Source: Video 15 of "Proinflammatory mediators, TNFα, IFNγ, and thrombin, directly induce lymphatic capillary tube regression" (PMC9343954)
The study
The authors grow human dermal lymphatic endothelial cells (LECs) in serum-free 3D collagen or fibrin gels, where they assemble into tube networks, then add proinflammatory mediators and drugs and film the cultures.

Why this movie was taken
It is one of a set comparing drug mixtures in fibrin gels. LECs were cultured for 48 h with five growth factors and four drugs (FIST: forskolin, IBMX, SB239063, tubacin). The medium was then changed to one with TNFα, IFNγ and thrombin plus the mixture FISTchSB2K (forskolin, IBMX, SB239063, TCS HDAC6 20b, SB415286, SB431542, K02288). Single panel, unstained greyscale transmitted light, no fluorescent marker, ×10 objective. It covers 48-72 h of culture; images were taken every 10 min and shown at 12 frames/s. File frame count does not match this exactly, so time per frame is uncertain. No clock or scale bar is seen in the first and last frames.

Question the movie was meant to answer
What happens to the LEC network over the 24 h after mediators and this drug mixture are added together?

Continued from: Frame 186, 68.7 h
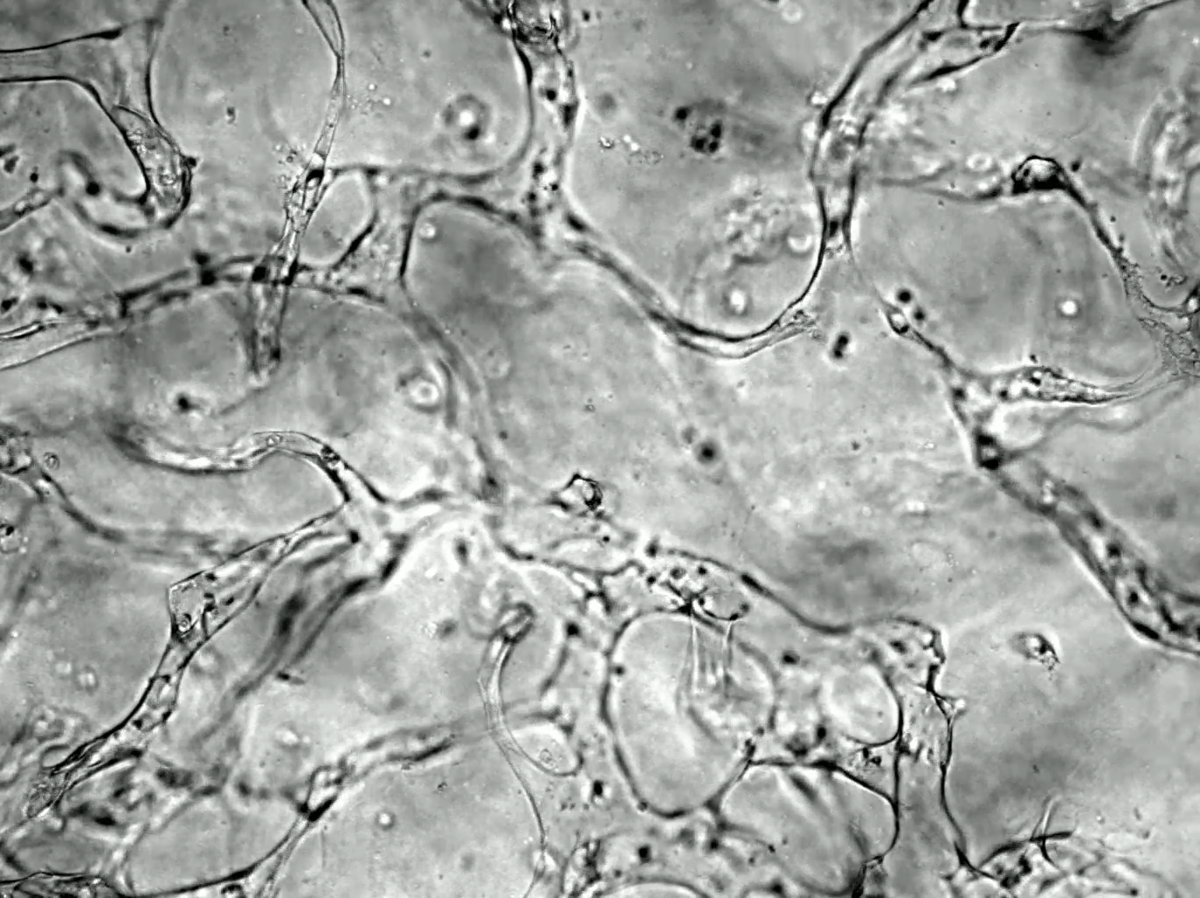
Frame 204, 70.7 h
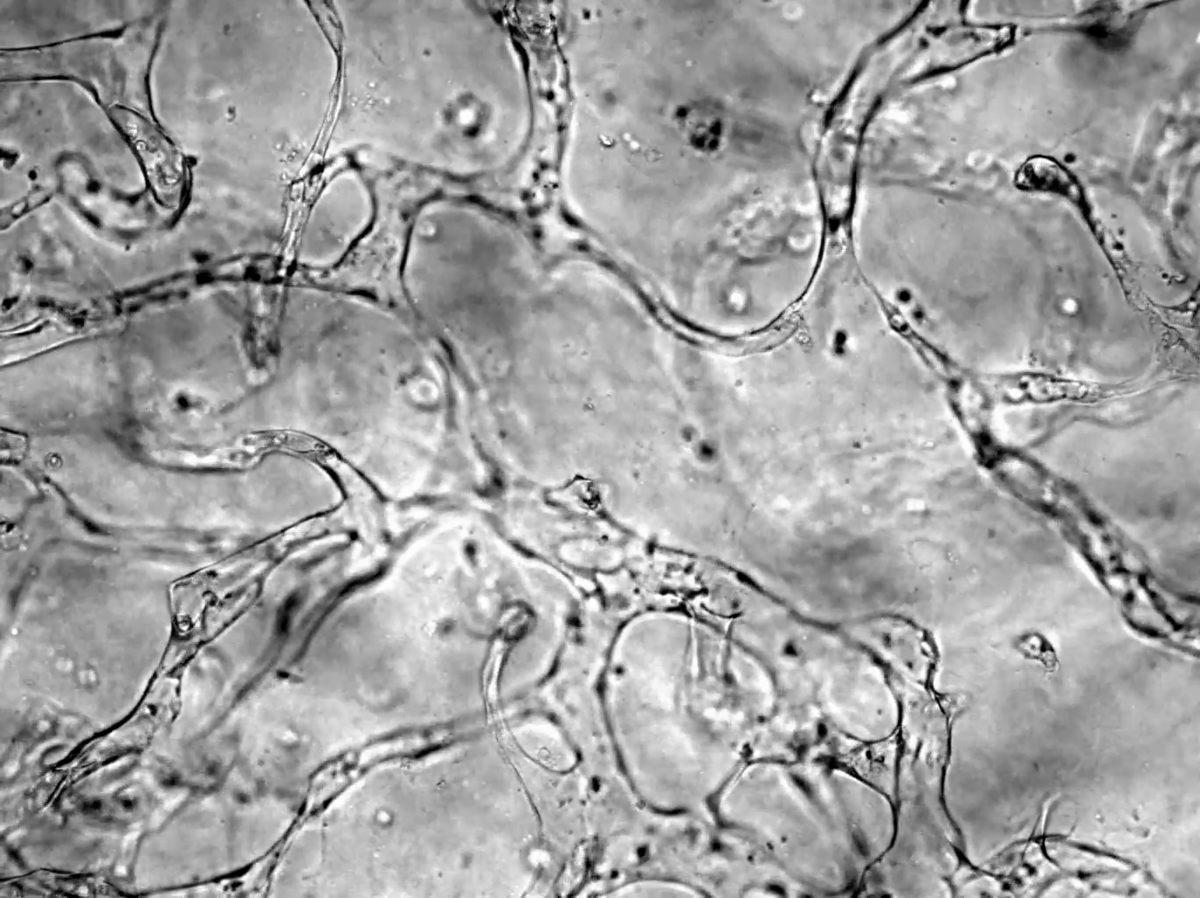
Lymphatic endothelial cells keep the tube network together almost 23 hours after the mediators were added, and one weak tether now grows into a real link. The strand from the upper-right neck to the finger-like process darkens from about 69.1 h and by 69.7 h is a firm cord, as the process loses its blunt end and tapers along it. Cell material probably moves onto the old tether, which would guide reconnection across fibrin; the change is too large and too local to be only focus.

Poorly anchored parts still pull in. The compacted upper-right cell loses its pointed side and, by about 69.7 h, rounds into a smooth bulb at the end of its strand. Its free side has probably released fibrin while the strand still holds it to the right-hand cells. Contraction or early degeneration remains possible, as there is no fragmentation to show death.

Elsewhere, cells spread or share tension. At the upper left, the upper margin of the small gap bows outward, turning an angular space into a smooth oval, as expected of cells pulling along joined edges. The lower-left tube gains a clear-centred bulge from about 69.7 h, possibly a widened lumen or vacuole.

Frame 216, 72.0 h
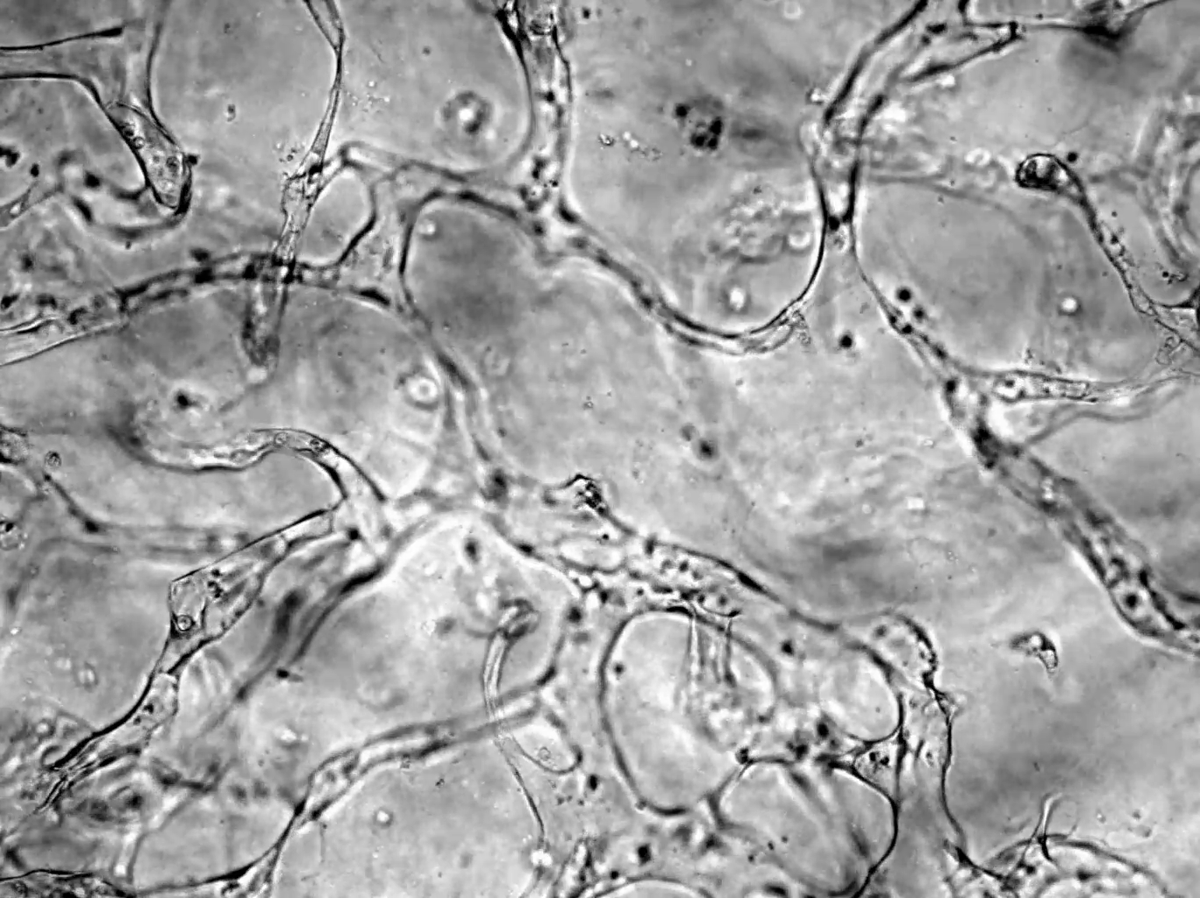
Lymphatic endothelial cells finish the 24 h after mediator addition with their main tube network still in place. The branches keep their layout and many paired walls, so neither general retraction nor breakup has occurred. On the right, the finger-like process has narrowed into a tapered cord that runs up its former tether to the upper-right neck, so neck, right-hand cells and wide right-hand tube now form one continuous path. Cells have therefore rebuilt a route that was reduced to fine strands in the first hours, although an open lumen is not shown.

Other remodelling is small and local. At the upper left, the smooth oval gap becomes angular from about 71.3 h, and its upper right margin is less sharply closed by 72.0 h, so the even tension I inferred at 70.7 h was temporary; slight defocus may contribute. The upper-right bulb stays on its beaded strand without fragmenting, which fits an anchored, contracted cell better than advanced death, though viability is unknown.

Across the movie, isolated cells and weak links changed most, while most joined tubes endured and some that parted were rejoined. Junctions, fibrin adhesion and restrained contraction probably explain this. This movie alone shows persistence, not which drug caused it, nor whether the lumens are still open.

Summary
Lymphatic endothelial cells hold a tube network together through cell-cell junctions, grip on fibrin, and a balance between contraction and protrusion. At 48.0 h the network was branched, with many paired walls. Weak links and solitary cells pulled in first: by 50.8 h the wide right-hand tube appeared parted from the cells above, the cord from the upper-right neck had thinned to a strand, and the vacuolated solitary cell had rounded. After the focus shift near 51.5 h, parting alternated with repair. The tube at the left-hand junction drew apart around 53-56 h and was continuous by 59.3 h, and the right-hand tube rejoined the cells above by about 59.7 h. The strand to the upper-right neck thickened from about 69.1 h, giving a continuous path by 72.0 h. Some losses lasted: one arm of the upper central fork detached near 61 h, the process hanging below the upper-right neck condensed, and the upper-right cell contracted into a bulb.

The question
Over the 24 h after mediators and drugs were added together, the network persists and remodels locally, without general retraction or breakup. The 48.0 and 72.0 h frames show this best. In the companion fibrin movie with FIST and the same mediators (Video 11), cells are breaking into granular fragments by about 58 h and little continuous network remains at 72 h, whereas FIST without mediators (Video 10) keeps tubes. The contrast supports protection by the new mixture. Because FIST also raises cAMP, blocks p38 and inhibits HDAC6, those actions alone do not explain it; the added GSK-3 and receptor inhibitors, or the changed HDAC6 inhibitor, are better candidates. A network also persists without K02288 (Video 14), so that drug seems dispensable for visible persistence. Each condition was judged from one field, focus changes, and transmitted light cannot prove open lumens, viability or barrier function.

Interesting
First, solitary cells reshape and round up more than cells in tubes, perhaps because shared junctions and anchorage resist contraction. I am moderately sure, as few cells were followed and focus shifts. Tracking many cells with a viability dye, with and without VE-cadherin blocking, would test this.

Second, tubes part and later rejoin at the left-hand junction and on the right, so network survival may include repair as well as resistance. I am fairly sure of the later continuity, less sure that the gaps were complete. Confocal z-stacks of membrane-labelled cells, with dye perfusion, would show whether a lumen reconnects.

Third, a fine strand seems to guide the rebuilt link at the upper-right neck: it was seen in most of the movie, almost vanished near 62-63 h, then thickened as the finger-like process tapered along it. Whether it was one lasting tether is a guess. Cutting such strands with a laser and watching whether links still re-form would test it.

